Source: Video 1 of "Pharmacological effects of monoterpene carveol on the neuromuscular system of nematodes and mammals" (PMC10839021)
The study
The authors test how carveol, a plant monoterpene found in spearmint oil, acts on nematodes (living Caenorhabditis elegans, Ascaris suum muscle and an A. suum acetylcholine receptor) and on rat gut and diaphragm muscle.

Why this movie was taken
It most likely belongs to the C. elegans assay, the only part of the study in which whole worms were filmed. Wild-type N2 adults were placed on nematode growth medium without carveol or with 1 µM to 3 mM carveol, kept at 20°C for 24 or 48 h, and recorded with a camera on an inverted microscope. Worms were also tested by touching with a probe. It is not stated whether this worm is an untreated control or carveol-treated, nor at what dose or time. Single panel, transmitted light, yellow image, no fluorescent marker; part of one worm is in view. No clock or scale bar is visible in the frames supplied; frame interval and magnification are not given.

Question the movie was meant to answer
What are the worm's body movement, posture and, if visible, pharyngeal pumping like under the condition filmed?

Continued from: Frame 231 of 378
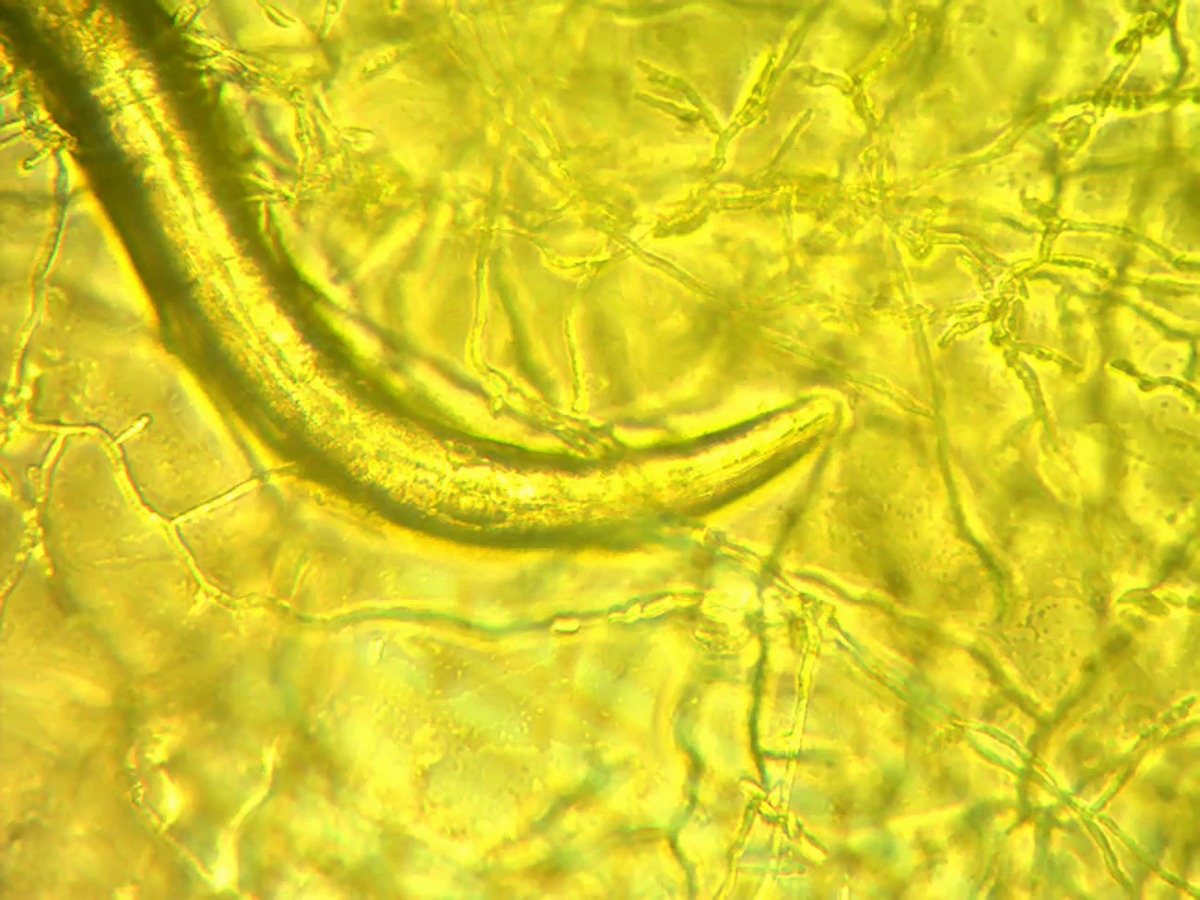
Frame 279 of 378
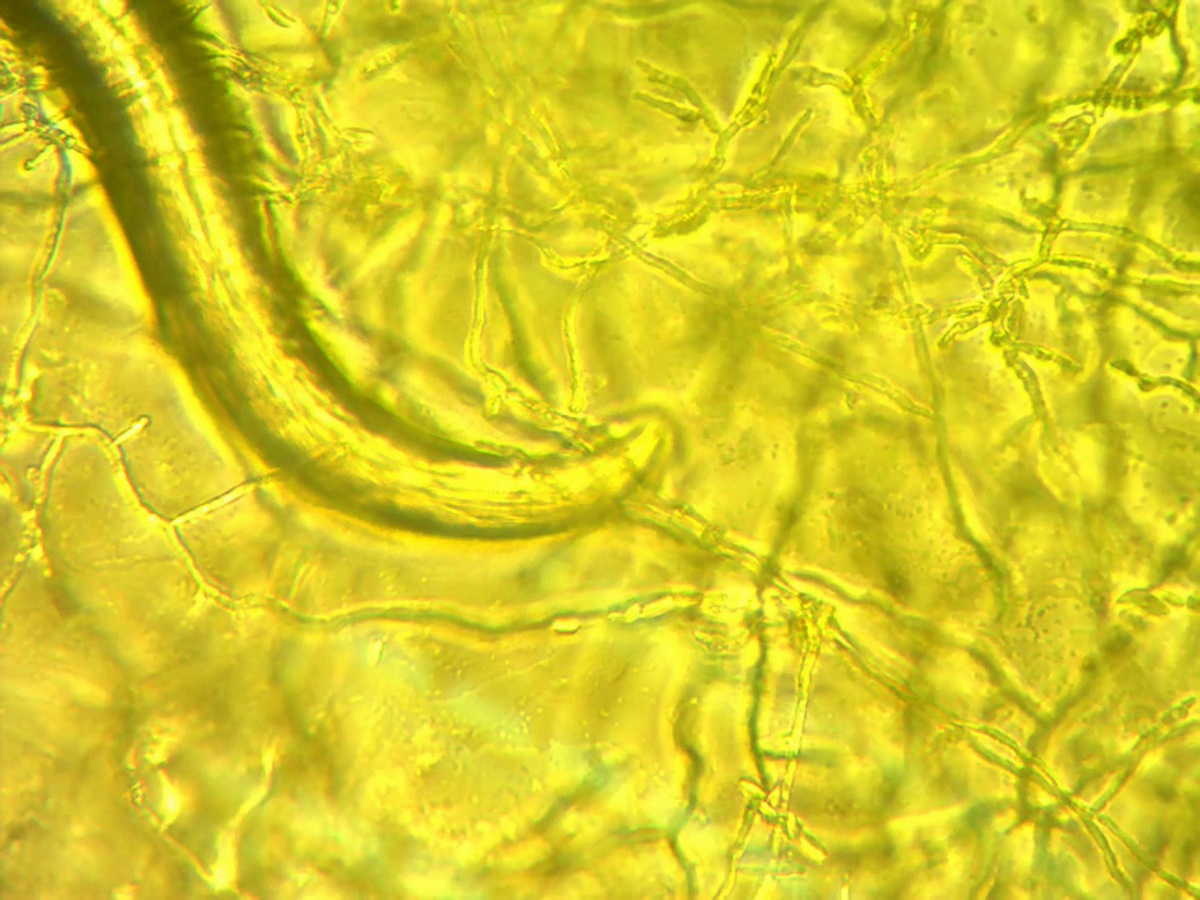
The worm is alive, most likely: after about eight seconds of stillness at ordinary video rate, its body moves abruptly, in two strokes. The tip leaves its rest and blurs, and in about a third of a second the end curls into a deep hook toward the inner side, probably as cholinergic motor neurons contract inner-side muscle while the outer side relaxes. After a brief hold the hook unbends just as fast, and the end comes back into focus about one and three-quarter body widths short of its old position. Some of this extent may be tilt, but the body has probably slid back along its own track; over the last third of a second the blunt tip starts to creep out again.

Curling and then uncurling is harder to get from a single passive pull than from alternating muscle activity, so complete paralysis now looks unlikely, though weakness remains possible. Most hyphae stay put and the field does not jolt, which argues against firm entanglement or a knocked plate. Only the hypha beside the tip shifts, to a line it then keeps, so the resting tip had probably been bending it.

In *C. elegans*, gentle head touch evokes a quick reversal and often a deep turn (PMC3614513), which would suit this if the end is the head. The movement begins about half a second after the shade lifted, but no contact is visible, so touch, spontaneous activity and a push from outside the field remain possible.

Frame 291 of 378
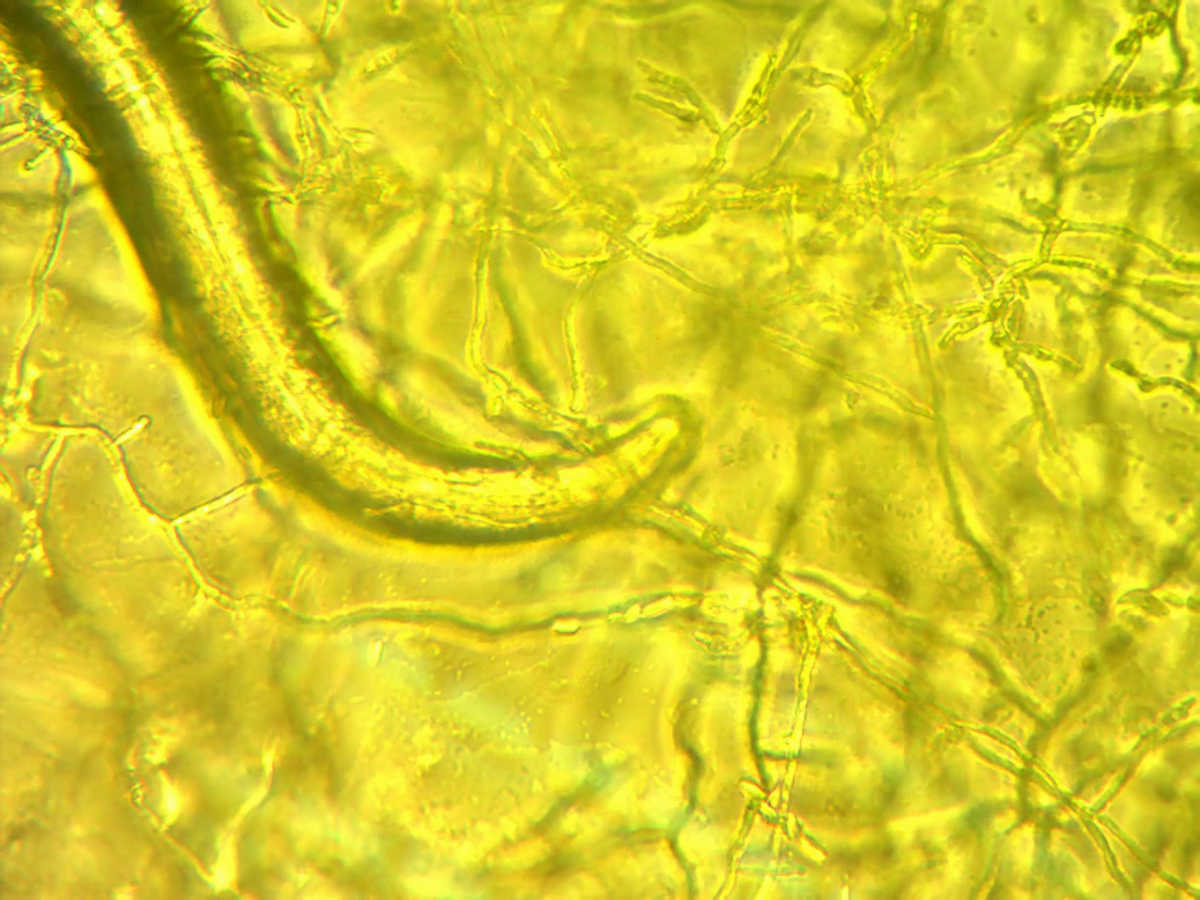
The worm is easing out of its withdrawal slowly, rather than repeating the sudden jerk. Over about 0.4 seconds at ordinary video rate, the tip extends by a small fraction of a body width and changes from a narrow hook to a rounded end, while most of the curl remains. Inner-side muscle is probably still partly contracted. As it relaxes, internal pressure and the stretched cuticle could push the tip back out without a new contraction, although weak activity on the outer side would look similar.

Lengthwise streaks inside the bend gradually give way to granules, while the surrounding hyphae stay equally sharp. The body is therefore probably rolling or settling, bringing gut tissue into focus; some internal sliding is also possible.

No contraction wave follows and no probe is visible, so this looks more like recovery than crawling. It does not settle whether the withdrawal was active or passive, or whether the worm is weakened.

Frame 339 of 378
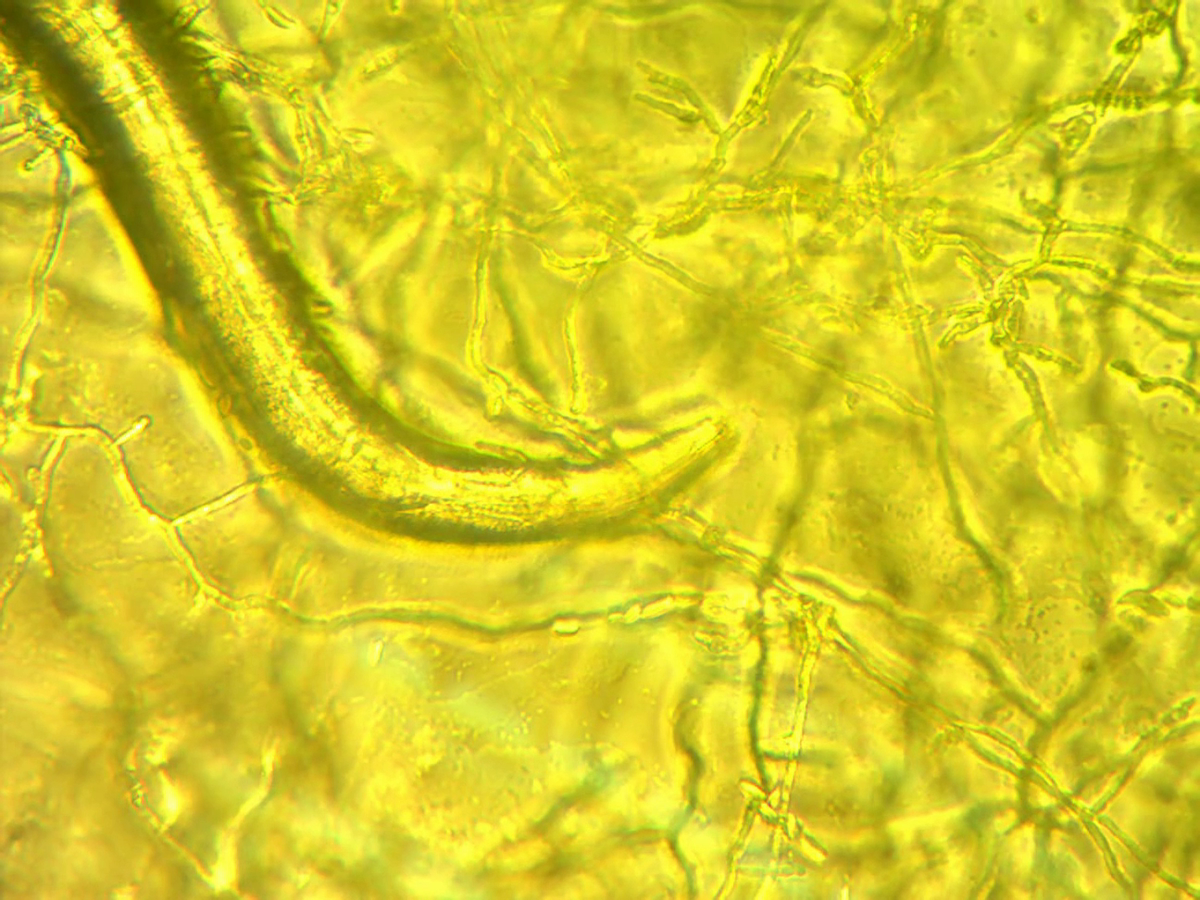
The worm continues to recover from its withdrawal, re-extending smoothly and ever more slowly. Over about 1.6 seconds at ordinary video rate, the tip advances by roughly a third of a body width and its hook opens into a gentle curve. The main bend barely changes, so no contraction wave is travelling along the visible body.

The tip's pace roughly halves over the interval, after being faster still just after the withdrawal. Starting fast and then slowing is what elastic recoil of the cuticle and internal pressure against friction would give; inner-side muscle gradually losing tension could look the same, and weak activity on the outer side is possible. Gut granules near the bend shift slightly toward the tip at first and then almost stop while the tip is still opening, so any sliding of the body ends early and the later recovery is local to the end.

The sustained recovery makes death less likely still, though recoil can follow a passive displacement as well as a contraction. Slow re-extension alone does not show weakness or a carveol effect.

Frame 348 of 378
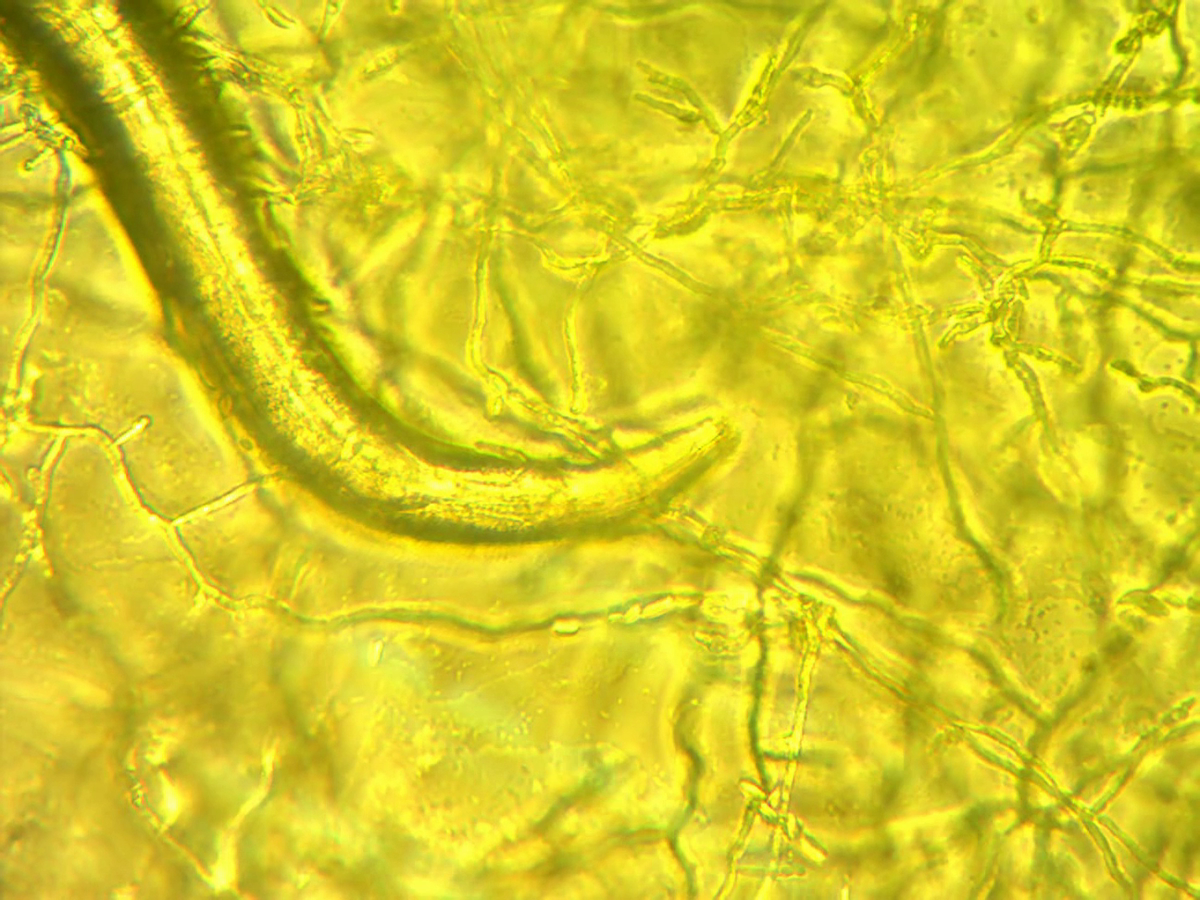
The worm's re-extension has slowed almost to a stop. At ordinary video rate this adds about 0.3 seconds, in which the tip gains only about a hundredth of a body width, while the flanks, main bend and hyphae hold their places. The gut granules shift little if at all, so the sliding or rolling has probably subsided too.

The tip still curves toward the inner side and remains nearly one body width short of its reach before the jerk. The body has probably come close to a temporary balance, with internal pressure and cuticle stiffness opposed by leftover inner-side muscle tension or by friction against the agar. The continued slowing fits the recoil seen over the preceding seconds. No contraction wave follows, so the worm has not resumed crawling, and a brief pause does not show weakness or a carveol effect.

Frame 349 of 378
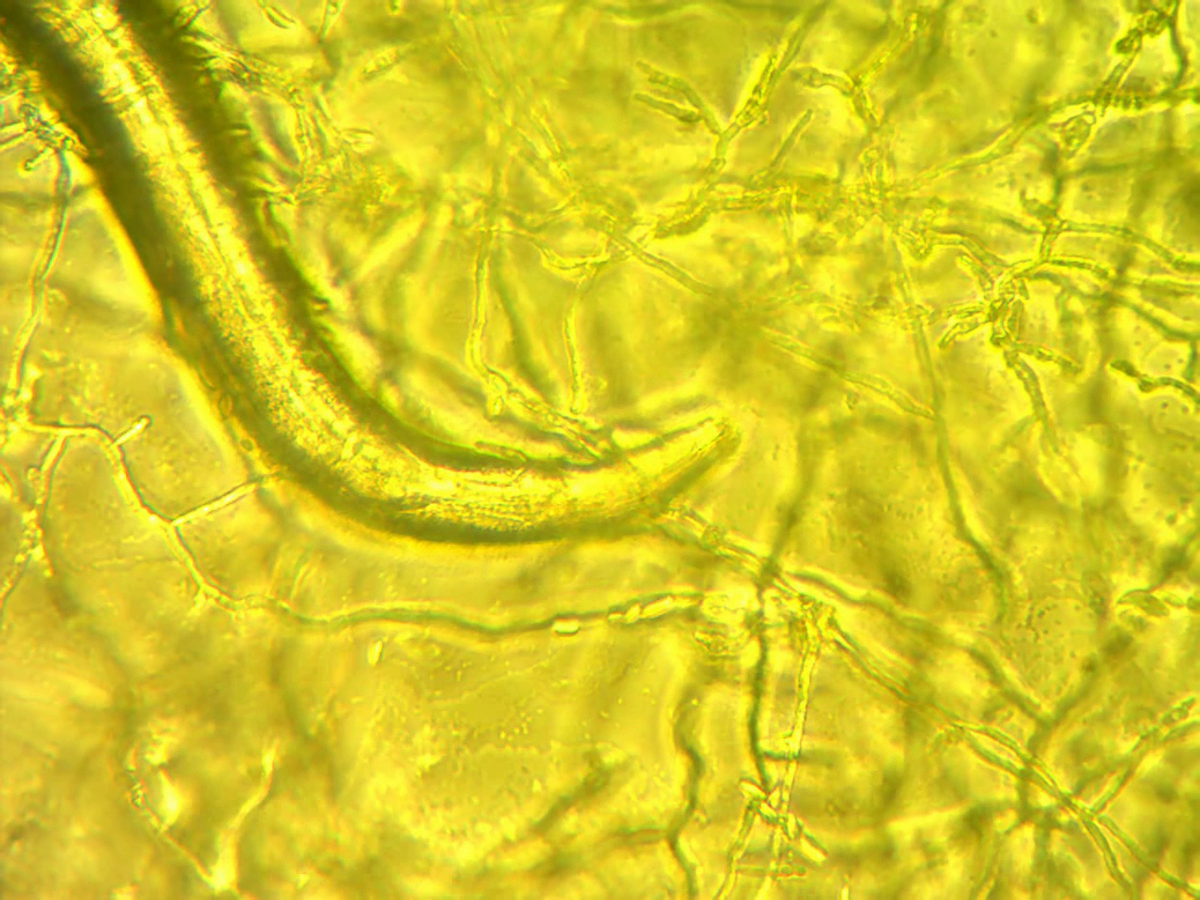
The worm is almost still across this step: the tip keeps its curve toward the inner side, and the flanks, gut granules and neighbouring hyphae stay in place. During movement the picture renews only about every four or five frames, so this step probably spans about 0.15 seconds at ordinary video rate rather than a thirtieth. In it the tip creeps out by less than a hundredth of a body width, so re-extension is nearly spent but not finished, and the balance between body stiffness and leftover muscle tension or friction stands as before.

The regular rows of pale patches over the agar off the outer flank vanish at once, while the particles beneath them stay put. They were therefore stray light rather than fluid or material from the worm, and their loss changes nothing about the animal. The cause of the withdrawal, whether touch, spontaneous activity or a push from outside the field, is still open.

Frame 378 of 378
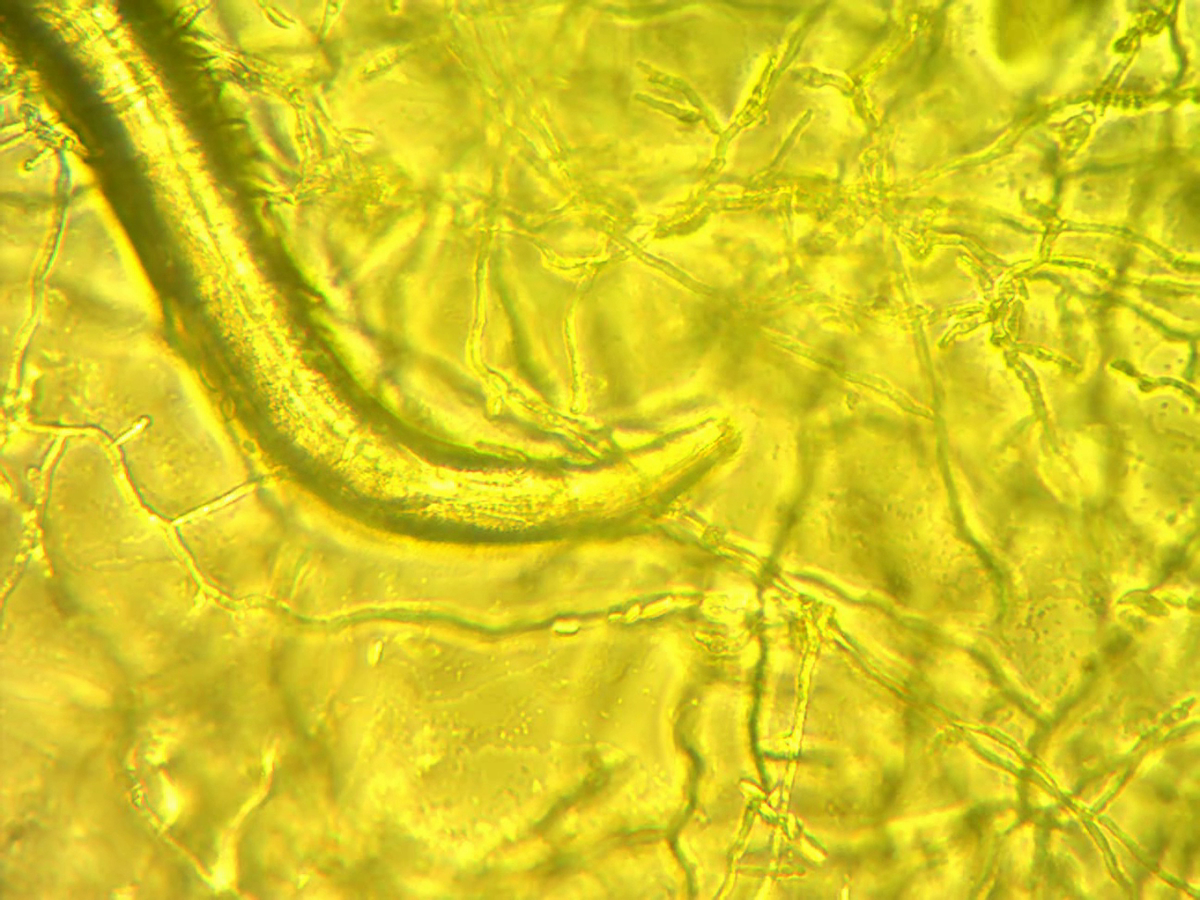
The worm has almost finished re-extending and settles into a new resting posture. Over about a second at ordinary video rate, the tip gains at most a sliver of reach, while the bend, flanks and gut granules stay in place. It remains curved toward the inner side, nearly a body width short of its original reach, so elastic recoil is probably balanced by leftover muscle tension or friction with the agar. No contraction wave follows.

Soon after the interval begins, an out-of-focus shape enters well beyond the tip, on the inner side of the bend. It shifts sideways and then pushes further in as a rounded, bright-rimmed end, while the hyphae there stay put. Its translucence and bright rim suggest another nematode or this worm's unseen end at a different height more than an opaque probe, though a probe is not excluded. It does not reach the cuticle, so it tests no touch response.

Overall, this part of the worm shows prolonged stillness, one abrupt curl and withdrawal, and slow, incomplete re-extension. That makes complete paralysis unlikely if the withdrawal was active, but with pumping unreadable and treatment unknown, it shows neither weakness nor a carveol effect.

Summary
A nematode moves when motor neurons contract body-wall muscle on one side while the opposite side relaxes; internal pressure and an elastic cuticle resist the bend and help restore shape. Times below assume 30 frames per second. For about the first eight seconds (to about frame 244), the visible end showed no bending wave, tip swing or movement of gut contents, and the hyphae against its flanks were not disturbed. Shade twice swept in from beyond the tip (frames 63–69 and 220–230), as if an object crossed the light path; no contact was visible. From about frame 249 (8.3 s) the end curled into a deep hook toward the inner side (257–264), then unbent as fast and lay about one and three-quarter body widths short of its old position by frame 268 (8.9 s). Alternating muscle contraction probably drove this, although a push from beyond the field is possible. The tip then re-extended at a steadily falling pace, probably through elastic recoil and falling muscle tension. It had nearly stopped by frame 348 (11.6 s) and ended still curved, nearly a body width short of its original reach (378, 12.6 s). No crawling followed.

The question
The movie answers partly. Posture is clear: one smooth, shallow bend at rest (frames 1–231), a deep hook during the jerk (257–264), a shortened, blunt hook after it (268–279), and a partly reopened curve (378). Movement is sparse: long stillness, one rapid curl and withdrawal lasting about two-thirds of a second, and slow, incomplete re-extension, with no propagating bend in the visible part. If the withdrawal was active, complete paralysis is unlikely, but reduced spontaneous activity remains possible. Pharyngeal pumping is not answered: no bulb or grinder is resolved, this end may be the tail, and the picture renews only about seven times a second, too coarse to follow three to five pumps per second reliably. With dose, exposure and control status unknown, nothing here can be attributed to carveol.

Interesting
First, the worm stayed still, then curled and withdrew about half a second after the second shade lifted; the first shade was followed by no movement. This could be a touch response, with muscle still able to contract despite low spontaneous drive, though a chance movement would look similar (moderate confidence in the pattern, low in its cause). Whole-worm filming with timed, visible touches, blinded to dose, plus muscle calcium imaging would test it.

Second, the curl and withdrawal took about two-thirds of a second, whereas re-extension took over two seconds and recovered only about half the distance. The falling pace suits elastic recoil against friction, but lingering muscle tension or a rolled body could contribute (high confidence in the asymmetry, low in its cause). Curvature tracking in control and treated worms, on agar and in liquid, would help separate these.

Third, branched filaments surround the worm and are very probably fungal hyphae; the one beside the resting tip shifted when the tip left. They might obstruct the worm or alter its food and chemical environment (low confidence in an effect). In *C. elegans*, being caught by a nematode-trapping fungus stops movement and pumping (PMC12205622), though no trap is recognisable here. Identifying the fungus by sequencing, then repeating the assay on clean plates, would show whether it contributes to the stillness.

